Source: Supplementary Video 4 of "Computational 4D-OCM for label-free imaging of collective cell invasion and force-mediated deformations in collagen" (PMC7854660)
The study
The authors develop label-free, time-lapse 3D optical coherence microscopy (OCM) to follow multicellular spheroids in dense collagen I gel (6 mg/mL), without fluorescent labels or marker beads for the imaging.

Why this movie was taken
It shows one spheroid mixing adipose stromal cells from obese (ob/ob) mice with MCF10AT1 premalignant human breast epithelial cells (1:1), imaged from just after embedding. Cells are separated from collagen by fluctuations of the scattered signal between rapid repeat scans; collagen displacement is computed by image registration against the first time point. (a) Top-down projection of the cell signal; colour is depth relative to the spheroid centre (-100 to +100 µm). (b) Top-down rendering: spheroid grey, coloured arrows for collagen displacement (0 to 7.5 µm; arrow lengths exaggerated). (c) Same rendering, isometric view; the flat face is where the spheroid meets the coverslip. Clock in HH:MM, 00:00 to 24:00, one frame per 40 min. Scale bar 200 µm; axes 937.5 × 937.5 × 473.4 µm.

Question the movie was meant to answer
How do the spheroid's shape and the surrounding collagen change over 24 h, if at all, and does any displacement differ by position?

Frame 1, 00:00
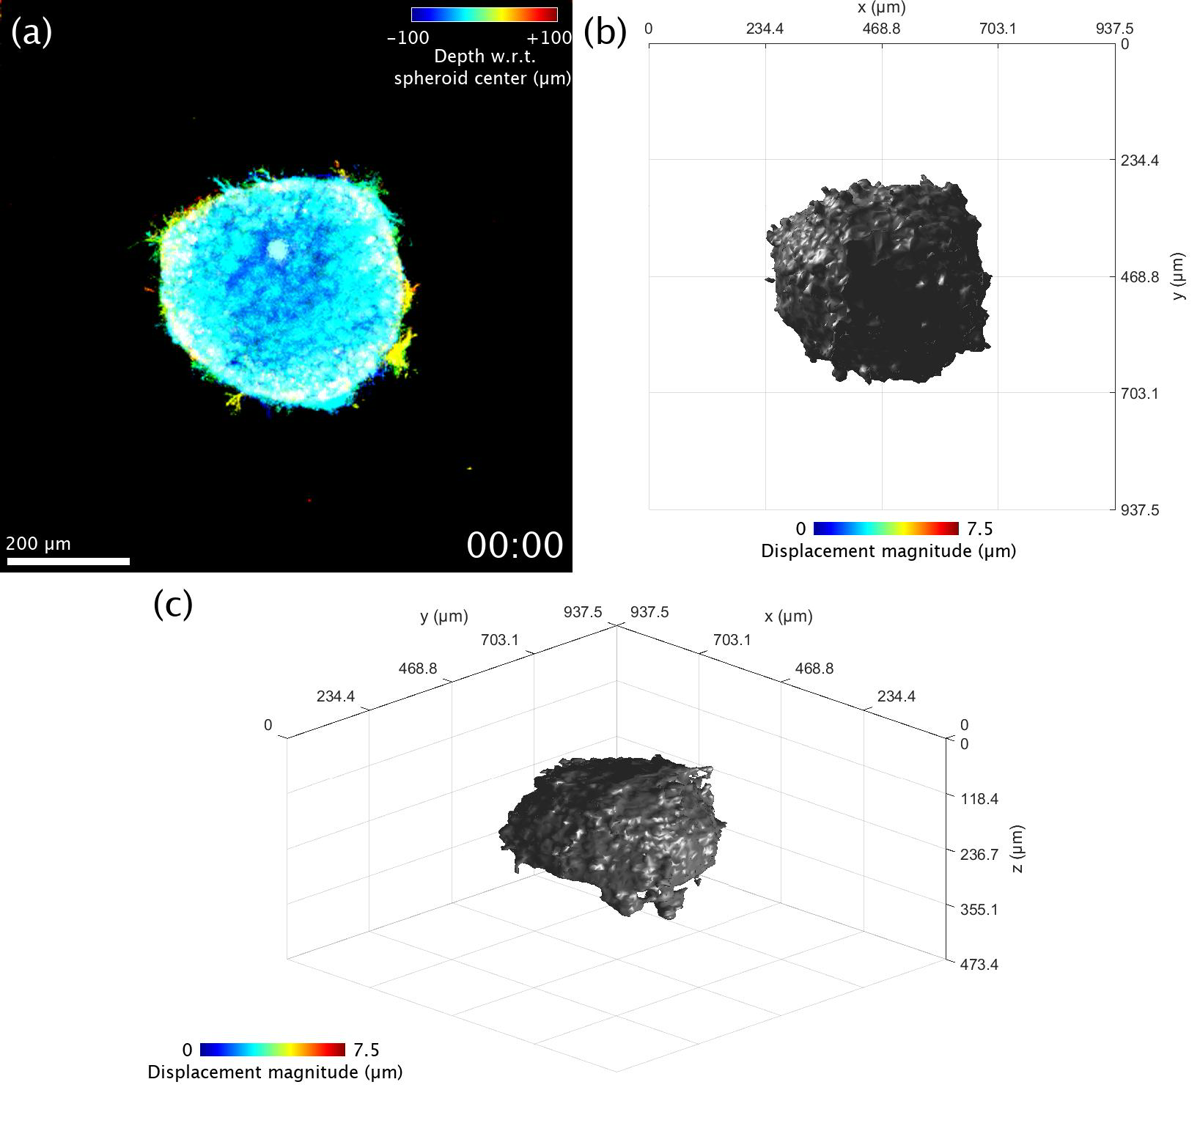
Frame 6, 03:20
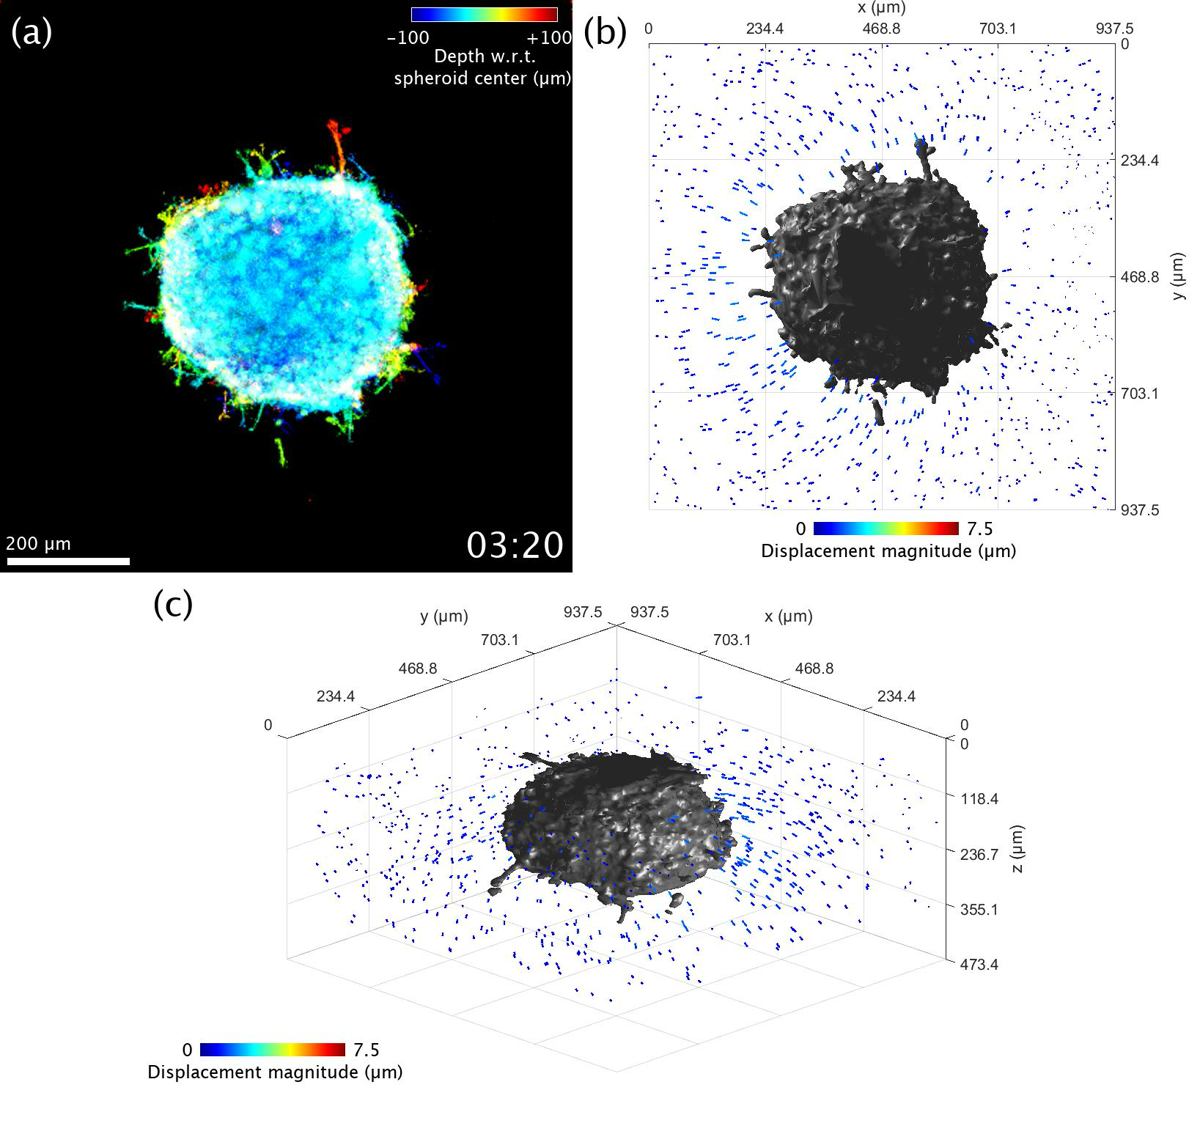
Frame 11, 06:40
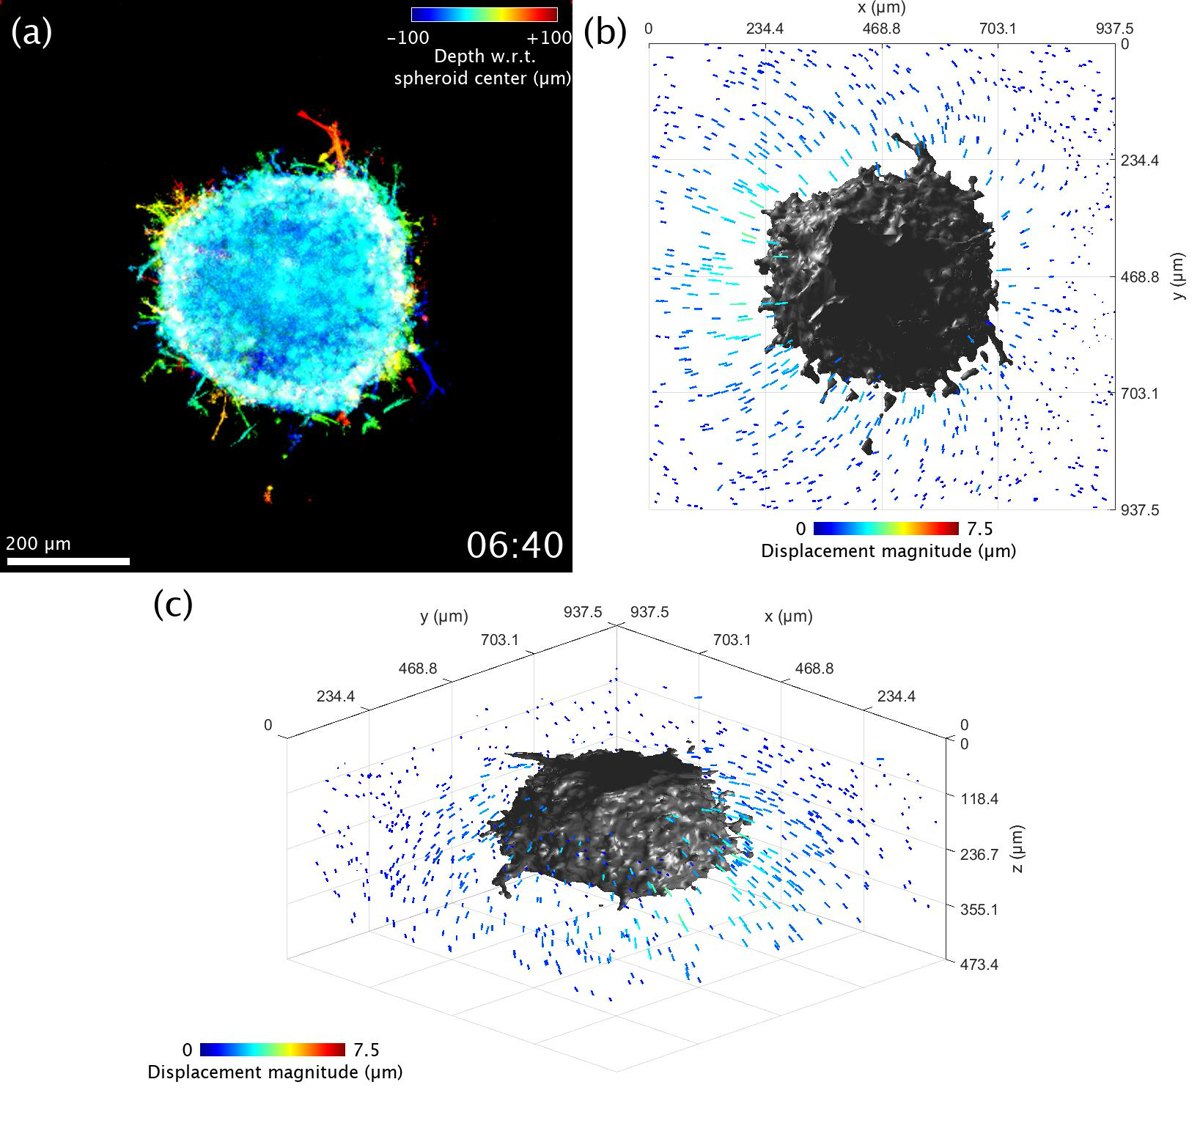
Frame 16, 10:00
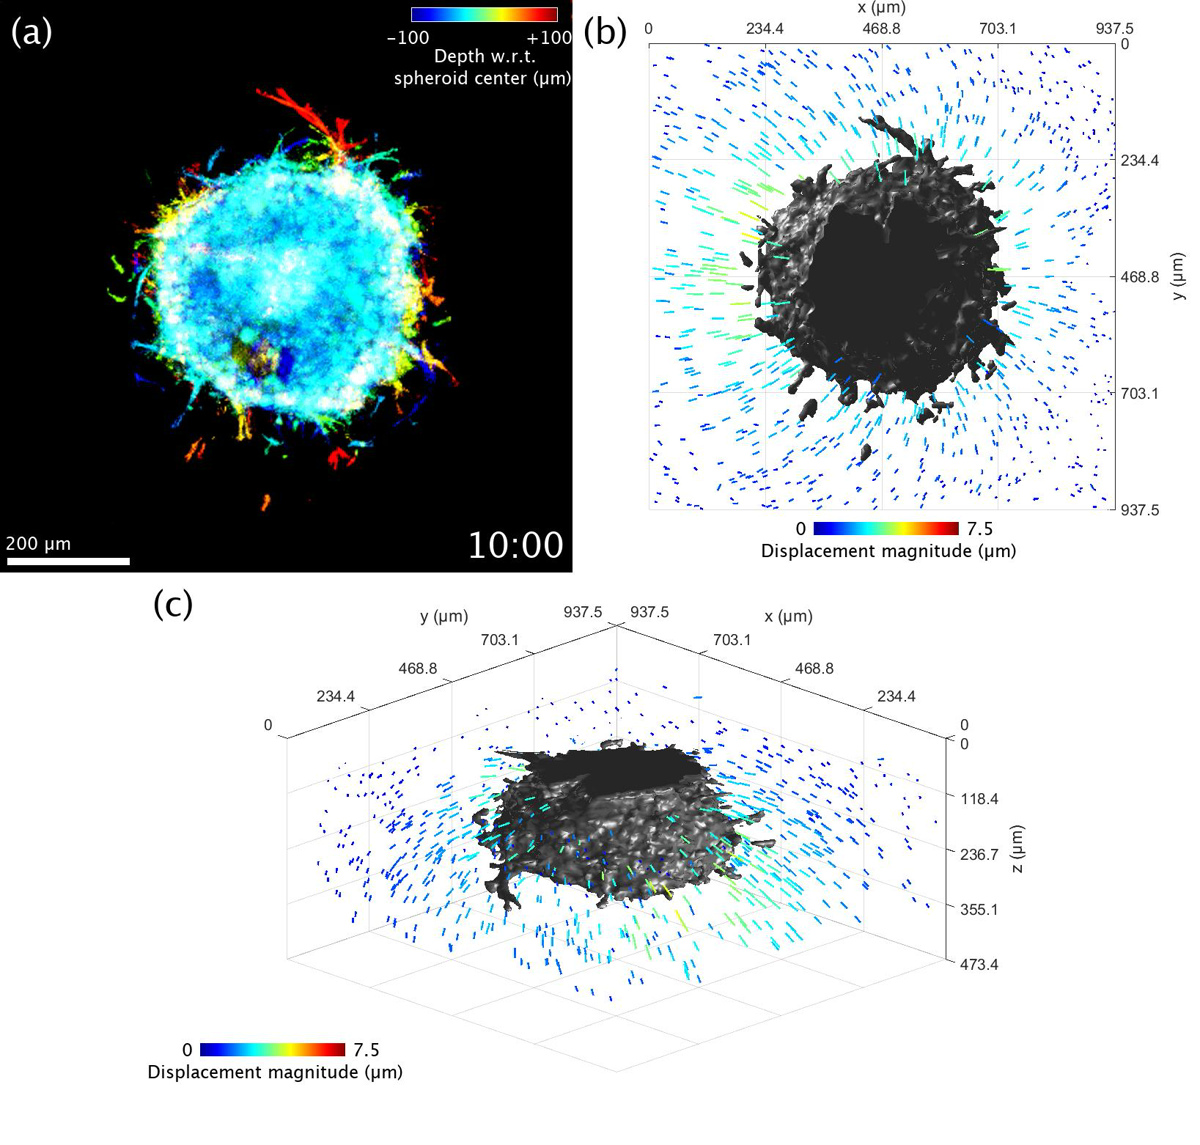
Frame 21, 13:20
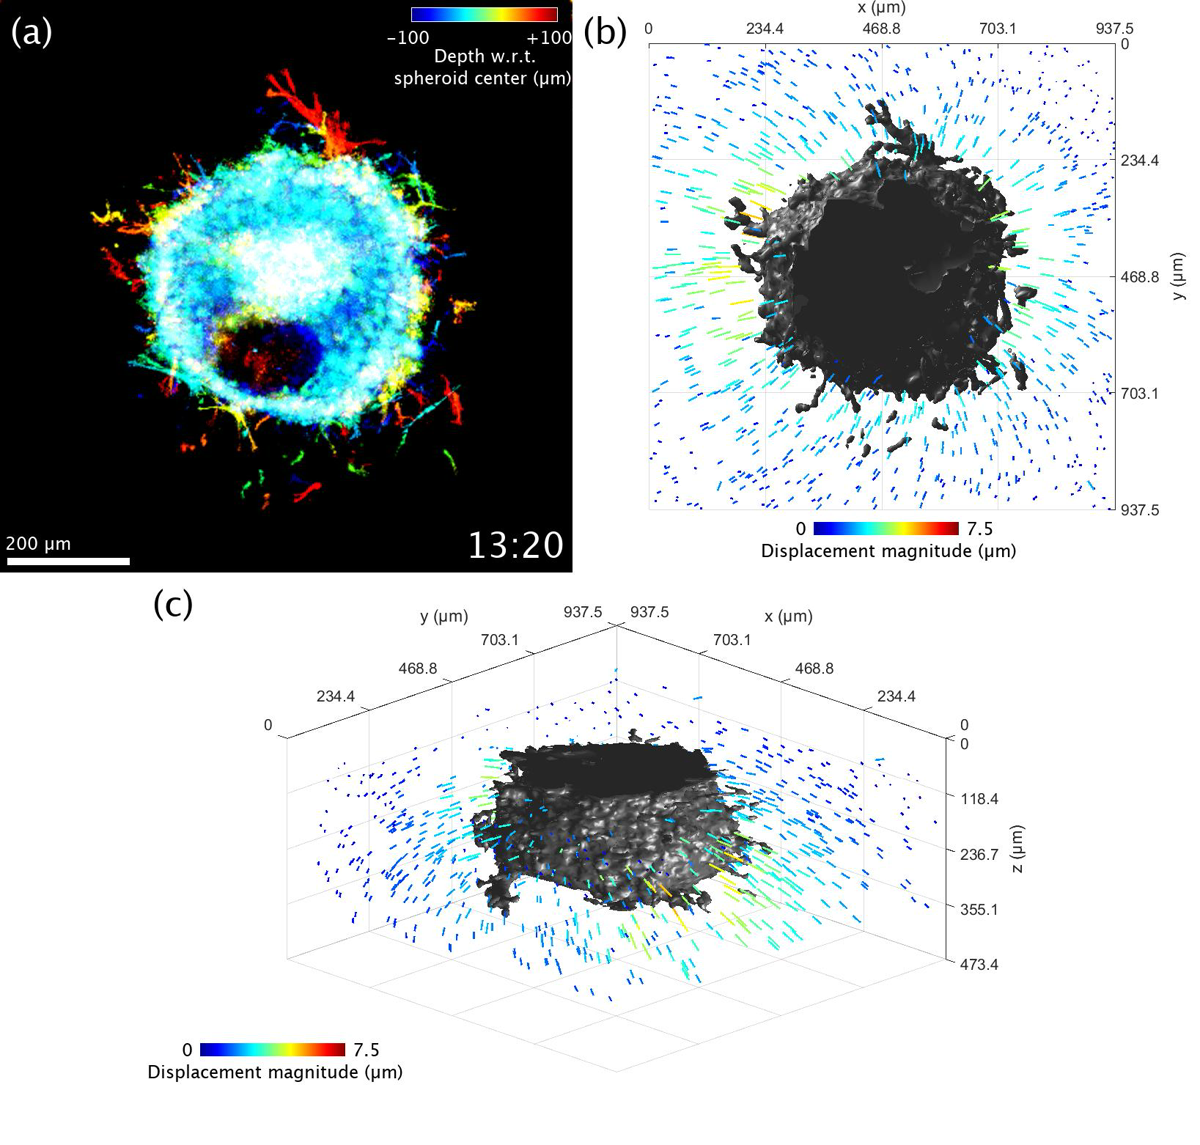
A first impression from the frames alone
The first hollow has a precursor hours before it opens. Frames: a small interior patch shifts toward mainly glass-side signal from about 02:40 and is clear by 04:40-06:00. The open dark region, with deep speckle, appears at the same site only from about 08:00-10:00. The notes date the change to about 08:00, so the site seems set earlier, before most cells have left the rim. Established: cavitation and death can start at a local defect or poorly supplied region. Inference: a pre-existing packing defect, local cell composition or a small fluid pocket may seed the cavity, so it is not simply a late, centred response to poor supply. Its off-centre position also argues against simple central starvation.

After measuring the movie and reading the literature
One hollow starts hours before it shows
In one ball of breast epithelial and fat stromal cells, the place where the first of two large hollows appears at about 10 hours is already losing mid-depth signal by 2.7–4.7 hours, probably because a buried gap is already forming there, though this movie cannot show the gap directly.

The decisive test, a slice through this spheroid at 2–6 hours, cannot be run: the movie has only a depth-coloured projection. What follows is one spheroid and the first of its two hollows.

Seen: the place where that hollow opens loses mid-depth (green) signal from early on, while signal from cells nearer the glass (blue) stays. At time zero the site is ordinary for its distance from the rim (15th percentile). At 02:40 it is in the lowest 1%, and from 03:20 the darkest interior point lies there or close by. From 04:40 to 09:20 it is the only patch passing a strict threshold, in 8 of 8 frames, and it grows into the cavity. Looser dips come and go elsewhere, so 02:40 is suggestive only. The second hollow has no early mark and opens in the opposite order, losing its glass-side signal first.

Inferred: the patch is the hollow itself, already small and buried. Each colour is a maximum over depth, so a gap in the middle layers shows only as a blue tint. The lean co-culture in Video 2 offers a test, because it also shows the equatorial slice. There, focal off-centre voids begin at 02:40–04:40. For voids present at frame 13, scattering halves before projected green in 4 of 4, by 4–8 hours. For the overlapping set at frame 17 it leads in 3 of 5, ties in one and follows in one. The projection therefore usually, not always, dates hollowing late. No Video 2 void was preceded by a blue patch as extreme as this one (0 of 4), so the signature itself has not repeated.

The first reader was right about place, earlier timing and off-centre position. The pre-existing seed is unproven: here the site is unremarkable at time zero, and 0 of 4 future void sites in Video 2 are marked then. Quiet or dying cells remain possible, since the channel records motion and low motion accompanies necrosis in other spheroids.

The source paper describes core-shell detachment and vacated, fluid-filled cavities for the lean co-culture (Figure 2), and Figure 4 shows this spheroid's end state. An ASC monoculture keeps a solid core (Video 1), though another opens gaps at its rim by 15:20. The cavity lies on the weakly displaced flank (2.2 against 3.6–5.0 µm), a single coincidence whose direction of cause is untested. What is left as new is a date and a place for one hollow's start: modest interest.

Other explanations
1. Pre-existing seed (packing defect, composition, fluid pocket). FOR: site slightly low by frames 2–4 and always off-centre. AGAINST: 15th percentile at frame 1 while deeper dips elsewhere never opened into this cavity; in Video 2, 0 of 4 future void sites are marked at frame 1 (95th, 27th, 13th, 41st percentiles of scattering). A subtle seed is not excluded. About 15%.
2. Cells there become quiet or die before any gap. FOR: the channel measures fluctuation, and low fluctuation goes with necrotic cores in dynamic OCT (PMC8606131); this movie has no scattering panel to exclude it; in Video 2 void 3 the projected motion signal fell before the equatorial scattering. AGAINST: most Video 2 voids become dark in scattering first. About 18%.
3. Shadow or display artefact. FOR: signal decays strongly with depth in Figure 2. AGAINST: rest of the interior stays at median green 205–223, and the patch becomes a sharp cavity losing all colours. About 7%.
The off-centre position argues against simple central starvation, but uneven supply through the glass-contact side is untested.

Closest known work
Nearest, opened: PMC7854660 (source). Same: co-culture spheroids, core-shell detachment, vacated cavities. Left as new: in one ob/ob co-culture, a backward trace placing the first hollow's mid-depth onset at 02:40–04:40, hours before the projection empties.
PMC10008632 (opened, passages): contractile muscle-cell sheets open holes, sites related to local density fluctuations; flat sheet, one cell type.
PMC8606131 (opened, passages): dynamic OCT of MCF-7 spheroids, low-fluctuation core attributed to necrosis; central and no cavity opening reported in the passages.
PMC7892880 (opened, keyword passages): co-culture spheroids in collagen; no hollowing passage found.
PMC8445475 and PMC13684131: not opened, abstracts only (microlumen coarsening; fibroblasts tending to the core).
Companion study (source ref. 31): not found in the open set, so unchecked.

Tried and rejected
Shadow of the early bright spot: about 100 px away and fading by frame 6. Chance dip: others exist at a loose threshold but none at 3 MAD in frames 1–15. A general rule that hollows are announced by a blue patch: rejected, absent for the second hollow and in 0 of 4 Video 2 voids. A general rule that tissue voids always lead the projection: rejected, 1 tie at the 75% level and 1 tie plus 1 reversal at half-loss. A claim that voids are confined to co-cultures: narrowed, since rim gaps occur in an ASC monoculture. Caveats: void cut-off of 35 grey levels chosen from the intensity distribution; Video 2 void sets at frames 13 and 17 overlap; colours, not raw volumes, were measured.

